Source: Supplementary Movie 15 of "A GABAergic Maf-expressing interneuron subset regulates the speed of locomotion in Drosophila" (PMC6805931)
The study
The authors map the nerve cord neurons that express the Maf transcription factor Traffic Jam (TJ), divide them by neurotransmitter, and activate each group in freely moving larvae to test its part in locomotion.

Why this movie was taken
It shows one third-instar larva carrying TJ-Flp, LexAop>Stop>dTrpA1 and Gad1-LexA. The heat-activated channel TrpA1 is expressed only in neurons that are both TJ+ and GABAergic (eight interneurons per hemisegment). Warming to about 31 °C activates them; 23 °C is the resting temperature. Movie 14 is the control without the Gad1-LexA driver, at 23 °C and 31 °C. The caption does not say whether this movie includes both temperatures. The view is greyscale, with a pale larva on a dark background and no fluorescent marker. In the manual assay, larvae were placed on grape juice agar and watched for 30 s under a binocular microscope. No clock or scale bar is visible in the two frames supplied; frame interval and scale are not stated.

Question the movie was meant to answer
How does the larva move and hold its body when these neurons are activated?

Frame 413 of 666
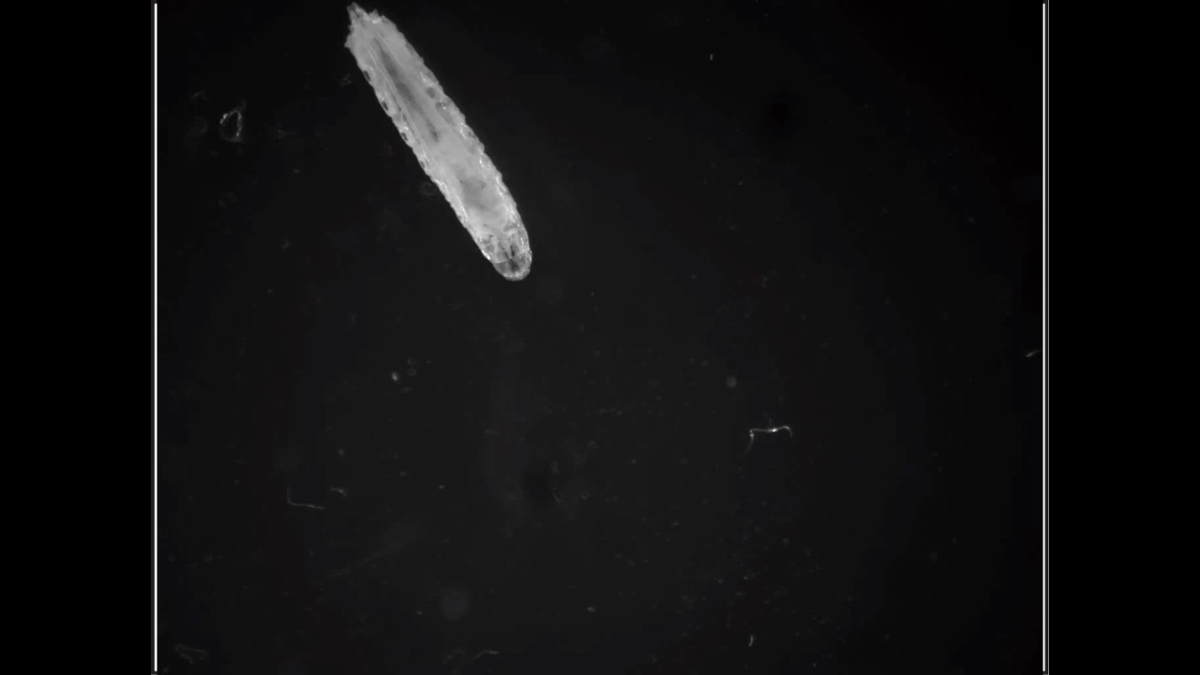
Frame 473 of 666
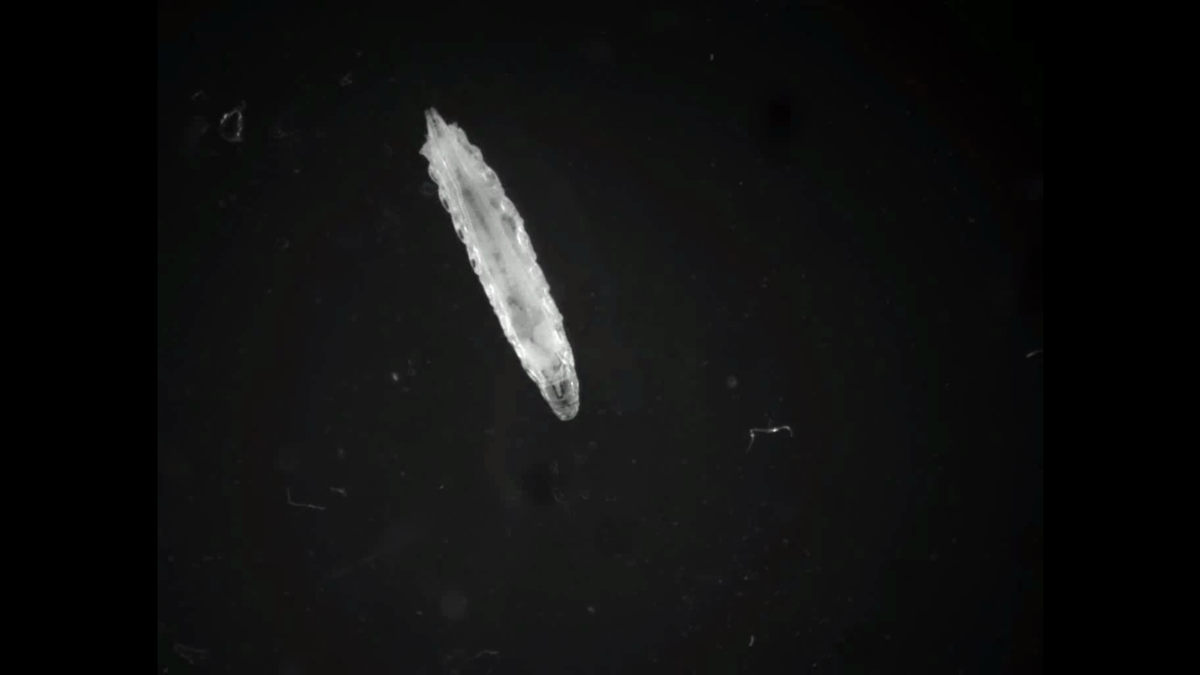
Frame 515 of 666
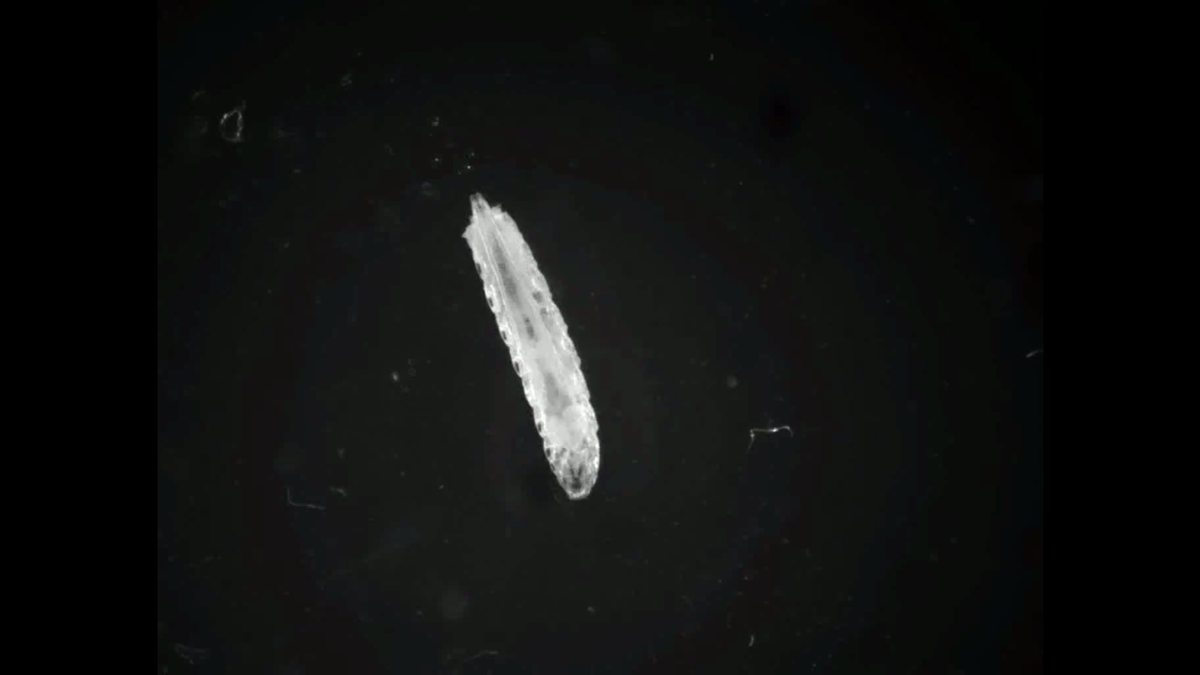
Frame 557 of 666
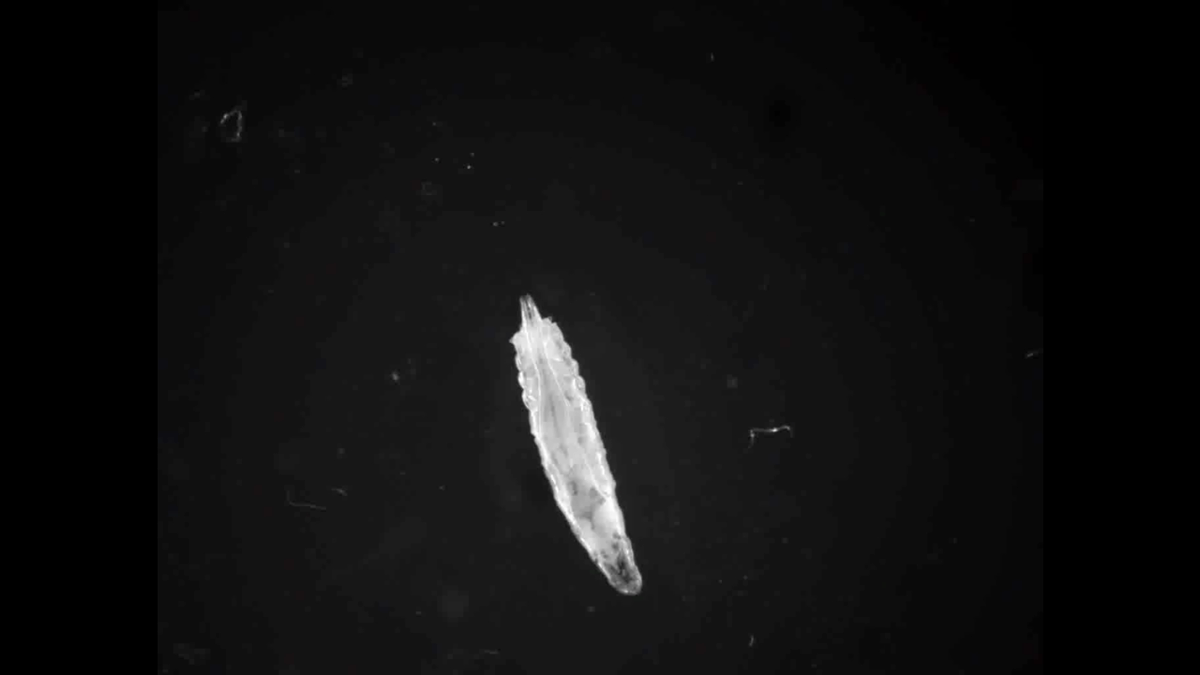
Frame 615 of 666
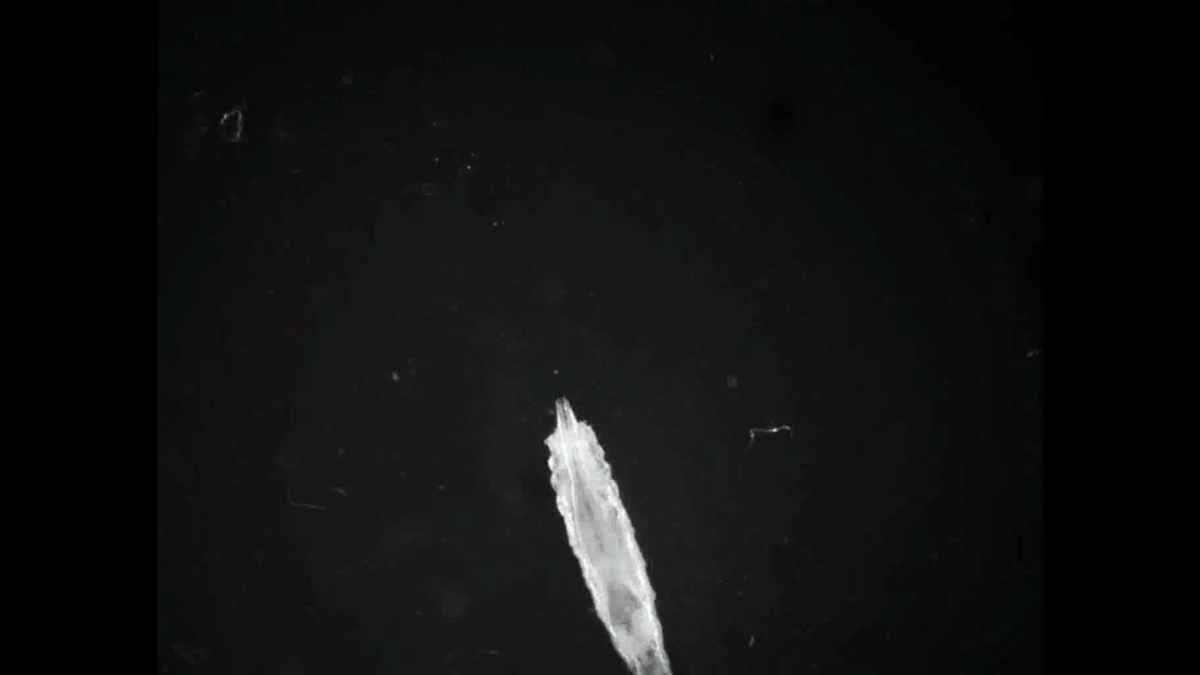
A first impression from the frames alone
Heat still quickens part of the stride, while the wait between head extension and the next tail step lengthens. By the notes' timing, tail step to next head push shortens from about 23 frames at 23 °C to about 17 at 31 °C, while head push to next tail step grows from about 1 frame to about 9. In the Movie 14 control, both temperatures keep the second interval near zero. A general loss of vigour would be expected to slow every phase, so this looks like a selective delay in starting the next wave. Inference: prolonged GABA release from TJ+ interneurons holds off the posterior segments, or delays a permissive signal from the front, without slowing conduction along the cord. Other work places GABAergic control of speed in the interwave phase. Overall slowing answers the movie's own question; the split between phases is the part worth a second look. It rests on one warm clip per genotype, with no clock.

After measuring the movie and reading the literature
One warmed larva pauses longer between crawling waves
In one filmed fly larva whose inhibitory Traffic Jam nerve-cord cells were switched on by heat, each of six crawling waves ran along the body faster than in the cool clip, but the tail then waited about twice as long before starting the next one.

This finding rests on one warm larva. No second close-up of its genotype was available, and neither the cause nor the mechanism can be tested in the movie.

A crawling larva sends a wave of contraction from tail to head, then starts another. Heat normally quickens both parts. In this clip only one part quickens.

I outlined the larva and followed both ends, then measured forward movement at twelve points along the body. In control Movie 14, warming shortened the stride from about 21 to 13 playback frames and the wave filled 81% of it at both temperatures. In the activated genotype the stride hardly changed, 24 to 26 frames. Wave transit fell from 18.8 to 12.6, while the time from wave arrival in the thorax to the next tail step rose from 6.2 to 13.4. The wave filled about half of the stride or less in 6 of 6 warm strides, against 0 of 4 cool and 0 of 20 control strides. This share does not depend on frame rate. Head and tail outlines agree: the tail step trails the head by about 6 frames instead of 2.

Some results speak against it. A first method, peak-picking, found no longer wait; it had jumped to the next stride in four of six cases, and I replaced it. The head does not finish and then wait, as first described: it creeps forward through the pause and ends with the tail step. The pause is in the abdomen. In Movie 17, where TJ+/Per+ cells are activated, 4 of 6 warm intervals show the pattern, but so do 2 of 9 cool ones. Movie 20 could not be measured.

The argument that lost vigour would slow every phase is unsound: slow larvae mostly lengthen the gap between waves. Better evidence is that strides of nearly equal length are divided differently, and that heated controls do not pause. The first reader's mechanisms, GABA holding off posterior segments or a delayed signal from the front, remain untested.

The paper reports fewer waves and lower speed, plotted in Fig. 6. I found no division of the stride in the text searched, that figure or the supplements searched. The nearest known result is a 2023 paper in which activating the GABAergic interneuron A31c lengthens the gap and the stride but not the wave. What is left as new is the same split for the TJ+ GABAergic set, in one larva. Timing both phases in the authors' other larvae, at a known frame rate, would settle it.

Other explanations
1. Ordinary slow crawling (about 30%): larvae vary mostly the interwave with speed, so the first reader's premise that loss of vigour slows every phase is wrong; unactivated Movie 17 also has 2 of 9 long-pause intervals. Against: at nearly equal stride (24 v 26 frames) the cool larva spends 6.2 and the warm 13.4 frames between waves, and heated control strides do not pause. The neurons may also act by setting such a slower drive.
2. Individual larva or posture (about 15%): the warm larva is longer (about 320-325 v 295-303 px) with protruding spiracles; one clip per condition cannot exclude it.
3. Tracking or aliasing artefact (about 5%): about 8-9 images per stride and repeated segments give false matches (mid-body bins at the tail step). Against: head and tail contours, independent of matching, show the late tail.
4. Different playback speed (under 5% as cause): cannot change the share of the stride; image spacing is equal in both clips.

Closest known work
PMC10409504 (opened), the nearest: larvae vary crawling frequency mostly through the interwave; A31c activation or A26f inhibition (both GABAergic) lengthens interwave and stride without a significant change in wave duration. Same: GABAergic cord interneurons, selective interwave lengthening. Left as new: the phase split for the TJ+/Gad1+ set under heat activation, in one larva. Whether A31c is among the eight TJ+ cells was not settled.
PMC6805931 (source, opened): fewer waves and lower speed, not the phase split.
PMC4938655 (opened): TrpA1 screen with slow but no fast lines; the passages read do not measure the interwave.
PMC4559423 and PMC3616270 (titles and openings only): inhibitory premotor neurons; wave timing model.

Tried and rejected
First tracking run over all clips returned nothing. Peak-picking of wave arrival gave a null result for the wait (4.0 v 3.2) and bimodal warm transits, 13-14 or 25-31 frames, because it jumped to the next tail step; replaced by ridge following, a choice made after seeing the data. Movie 20 gave zero or erratic transits even at 23 C, so no conclusion. Movie 17 warm mask failed and was redone. Movie 19 and 20 contours are low resolution. Cross-correlation lag is ambiguous by one stride (-13 in Movie 14 at 31 C; -12 in Movie 17 and 20 at 31 C), so half-displacement lags were preferred. Different template sizes for motion matching were not run.

